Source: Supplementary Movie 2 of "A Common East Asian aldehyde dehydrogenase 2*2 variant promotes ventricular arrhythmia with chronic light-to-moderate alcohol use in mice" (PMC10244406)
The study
The authors fed wild-type mice and mice carrying the East Asian ALDH2*2 variant (knock-in) a normal or 4% ethanol liquid diet for 7 weeks, and compared the electrical behaviour of their hearts, including the response to programmed electrical stimulation.

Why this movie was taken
It is the example from the wild-type, 4% ethanol group; the other three groups have their own movies. A heart was removed, perfused with warm oxygenated Tyrode's solution (Langendorff), stained with the voltage-sensitive dye Di-4-ANEPPS, which reports membrane potential, and treated with blebbistatin to reduce motion. Ventricular fluorescence was captured by a CMOS camera at 1000 frames/s. Arrhythmia was tested with burst pacing (20 Hz, 10 s, ten cycles). Single panel: the oval is the mapped heart surface, shown in false colour from dark blue/purple to red. The colour scale is not explained; it presumably follows the optical voltage signal. No clock or scale bar is printed, playback speed is not stated, and many frames are repeats.

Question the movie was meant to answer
How does electrical activity spread over the ventricular surface of this heart when it is tested by stimulation, and is the pattern regular or irregular from beat to beat?

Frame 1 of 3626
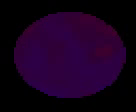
The ventricle is a sheet of electrically coupled cardiomyocytes. Each cell rests near -80 mV, fires when sodium channels open, and passes current to its neighbours through gap junctions, so excitation normally crosses a mouse ventricle as one smooth wave within several milliseconds. Potassium currents then repolarise the cells, and the refractory tissue behind the front stops the wave from turning back. Di-4-ANEPPS in the cell membranes reports this voltage, and blebbistatin uncouples contraction so that motion does not masquerade as voltage.

Burst pacing at 20 Hz tests this safeguard, and the authors describe this movie as recorded during ventricular arrhythmia. If recovery or conduction is uneven, a wave can block in one region, travel around it and re-enter; a rapidly firing focus is the main alternative. Chronic ethanol, which is oxidised to acetaldehyde, could promote such unevenness; this wild-type heart has working ALDH2 to clear acetaldehyde, so how vulnerable it is remains open.

At this moment the mapped myocardium shows no activation front: the optical signal is nearly even and at an intermediate level, so it cannot be called rest or depolarisation from this picture alone. Slightly higher patches, one inside the sheet near the side margin and one along the upper margin, could be residual repolarisation, early depolarisation or noise. A single frame cannot separate these, nor show whether the rhythm is regular.

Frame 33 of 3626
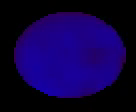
The ventricle ends this interval electrically quiet: nearly the whole mapped surface sits at the low end of the scale, which fits repolarised myocardium between beats. In this study's two normal-diet hearts, each beat rises quickly to the high end of the same kind of scale and decays back to a long low plateau, so high very probably means depolarised and low means recovered.

The signal is unchanged for most of the interval and then falls almost everywhere at once. Cells repolarising together would look like this, with potassium currents returning the membrane to rest. However, a picture held completely still and then replaced within a few frames is more likely an opening still giving way to the live recording, so I would not read the fall as a recorded repolarisation.

One interior patch near the side margin, and parts of the rim, stay higher than the rest. The patch may be myocardium that is slightly more depolarised at this phase, or tissue with a different dye background; the rim is less reliable. No front is visible, and neither re-entry nor beat regularity can be judged before a beat has been seen.

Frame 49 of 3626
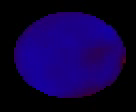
The ventricle remains between beats over this interval, but its recovered surface is becoming uneven. The interior patch that stayed higher before, and the nearby side and lower margins, rise together, while the upper margin on the other side of the patch falls a little further. Most of this happens in the first half, then the pattern largely holds, with no front travelling from one region to the next.

If a higher signal means depolarisation, the patch and these margins are the first tissue to move toward threshold. Excitation arriving from deeper muscle could produce this, because the dye signal blends some depth below the surface. A slow diastolic drift of voltage at an automatic focus could also do so. The neighbouring upper margin, falling at the same time, is probably still finishing its repolarisation.

Drift, slight motion or noise in a weak dye signal could produce similar patches, so whether this rise leads to a beat is what would decide between these readings. Nothing here shows block, re-entry or an irregular beat.

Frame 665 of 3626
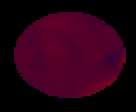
The ventricle is now firing regular, organised beats, about thirteen by this frame, one every 50 frames or so. The two latest beats peak in nearly the same pattern, with the strongest signal along the same lower margin and the same small weaker patch near the side margin. Gap junctions and recovery from refractoriness are therefore probably reliable enough here for each wave to follow the same path.

Each beat rises within about a sixth of the cycle, falls quickly at first, and then recovers over a slower shoulder. Sodium current probably drives the upstroke, and potassium currents the fast and slower recovery. The interior patch and the nearby side and lower margins rise slightly before the rest, which makes that side a likely early breakthrough. The upper margins stay high after the lower region has fallen, probably because they repolarise later.

The lower margin also steps up abruptly at about the fourth beat, stays high even between beats, and fades over the following beats while the rhythm continues unchanged. A shift that outlasts each action potential and leaves the beating intact is more likely tissue movement or baseline change than a new activation site.

Almost the whole surface returns to a low signal between beats, which argues against continuous surface re-entry. Whether pacing drives this rhythm, and its true rate, cannot be told.

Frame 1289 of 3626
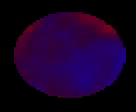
The ventricle is still conducting in the same organised sequence twelve beats later, so its coupling and recovery remain good enough to carry each wave the same way. The interior patch and nearby lower margin rise first, nearly the whole surface then depolarises together, and the lower region recovers while the upper margins are still high. The current frame almost matches the equivalent moment one cycle earlier, so this pair of beats shows no sign of alternation or a shifting path.

The patch is also among the first areas to fall, as expected of cells that fired early, which supports a breakthrough there. Its slow build before each upstroke, against the rapid collapse of most of the surface after the peak, may be blurred subsurface activation, slow diastolic depolarisation at a focus, or baseline drift.

The lower margin repeats its abrupt step about halfway through this interval, some fifteen beats after the first, and again fades without altering the sequence. Such slow recurrence fits a mechanical or perfusion cycle better than a conduction change. The surface again becomes mostly quiet between beats, with no rotating wave. Whether a pacing train drives these beats remains unknown.

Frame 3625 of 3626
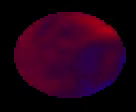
The ventricle still completes organised beats at the end of the movie, some 44 beats after the last note, and activates and recovers in the same order as before. The tissue at the interior patch rises first; the leading spot now lies slightly closer to the side margin, having crept by less than a tenth of the mapped width. A weaker rise appears in the lower part of the sheet before almost the whole surface is depolarised. One stable breakthrough region therefore still explains the onset, and its small gradual creep is more likely tissue or baseline shift than a new origin.

This early-firing side recovers first, the opposite side follows, and the upper margin stays depolarised longest, beside tissue that has already repolarised. Slower potassium-driven repolarisation there, with slightly late activation, could explain the sharp gradient. Such gradients can support re-entry, yet no wave re-enters the recovered tissue here, and the contrast is no greater than in earlier beats once slow drift is allowed for.

The whole surface now sits higher between beats than before, but each beat rises by the same amount, so this is a drifting dye baseline rather than lost resting potential. The lower-margin step recurs three more times, and beat spacing stretches slightly in a few runs of beats, which may be playback. No beat is dropped and no large-small alternation appears.

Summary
Cardiomyocytes in this ventricle act as one coupled sheet: sodium current fires each cell, gap junctions pass excitation on, and potassium currents restore rest. After an opening still picture, this cycle repeats 69 times, about every 52 frames, without a dropped beat. The normal-diet hearts' movies show fast rises to the high end of the scale and long low plateaus between, so high very probably means depolarised and the low signal at frame 33 is recovered myocardium. Each beat begins at an interior patch near the side margin and the adjoining lower margin. It reaches the opposite and upper sides about a tenth of a cycle later, then recovers from the lower side toward the upper margins. With slow drift removed, this order is the same early, midway and late. Two slow changes ride on it: the whole surface's baseline climbs throughout while beat size stays constant, and the lower margin steps up near frames 210, 980, 1770, 2500 and 3300, then fades. Real times are unknown.

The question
The movie answers this largely. Activity is regular and organised: beat intervals run from 49 to 63 frames, amplitude does not alternate, and consecutive beats repeat the same pattern across the surface. I saw no rotating wave, conduction block or fragmented activity. The surface falls almost wholly quiet in every cycle, whereas in the movie of the ethanol-fed ALDH2*2 heart, described by the authors as re-entrant, part of the surface is always active and excitation pivots near the lower margin. The authors label the present movie ventricular arrhythmia. If all the movies play at the same rate, its beats come six to nine times faster than those of the two normal-diet hearts after stimulation. It therefore looks like a fast, uniform ventricular tachycardia, from a focus or from a circuit hidden in the wall or on the unmapped side. Pacing capture is not excluded, as no stimulus is marked. One heart cannot establish an effect of ethanol.

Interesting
First, the lower margin's baseline steps up every 14 to 15 beats, then declines while beating continues, and most of the upper surface moves the opposite way. A reciprocal shift suggests residual motion, perhaps from the perfusion pump, more than a voltage cycle. Confidence is high that it occurs, moderate about its cause. Changing pump rate, ratiometric imaging and a microelectrode would separate these.

Second, the upper margin stays high for about a quarter of a cycle after the lower margin has recovered, in early and late beats alike. Longer action potentials there could cause this, and such gradients can favour re-entry. However, a normal-diet wild-type heart also holds a late signal near its upper margin, so it may be ordinary regional repolarisation or viewing geometry rather than an ethanol effect. Confidence is moderate. Action-potential-duration maps at matched rates across the four groups would test it.

Third, the 52-frame cycle would be about 19 Hz if each movie frame were 1 ms, close to burst pacing. It would leave little diastole, since mouse ventricular action potentials last about 40 ms at 8 Hz pacing (PMC8562203). Runs of four or five beats spaced 10 to 15% wider would not fit a fixed 20 Hz train, but uneven playback could stretch them. A simultaneous ECG and stimulus trace would show whether the rhythm outlasts pacing.

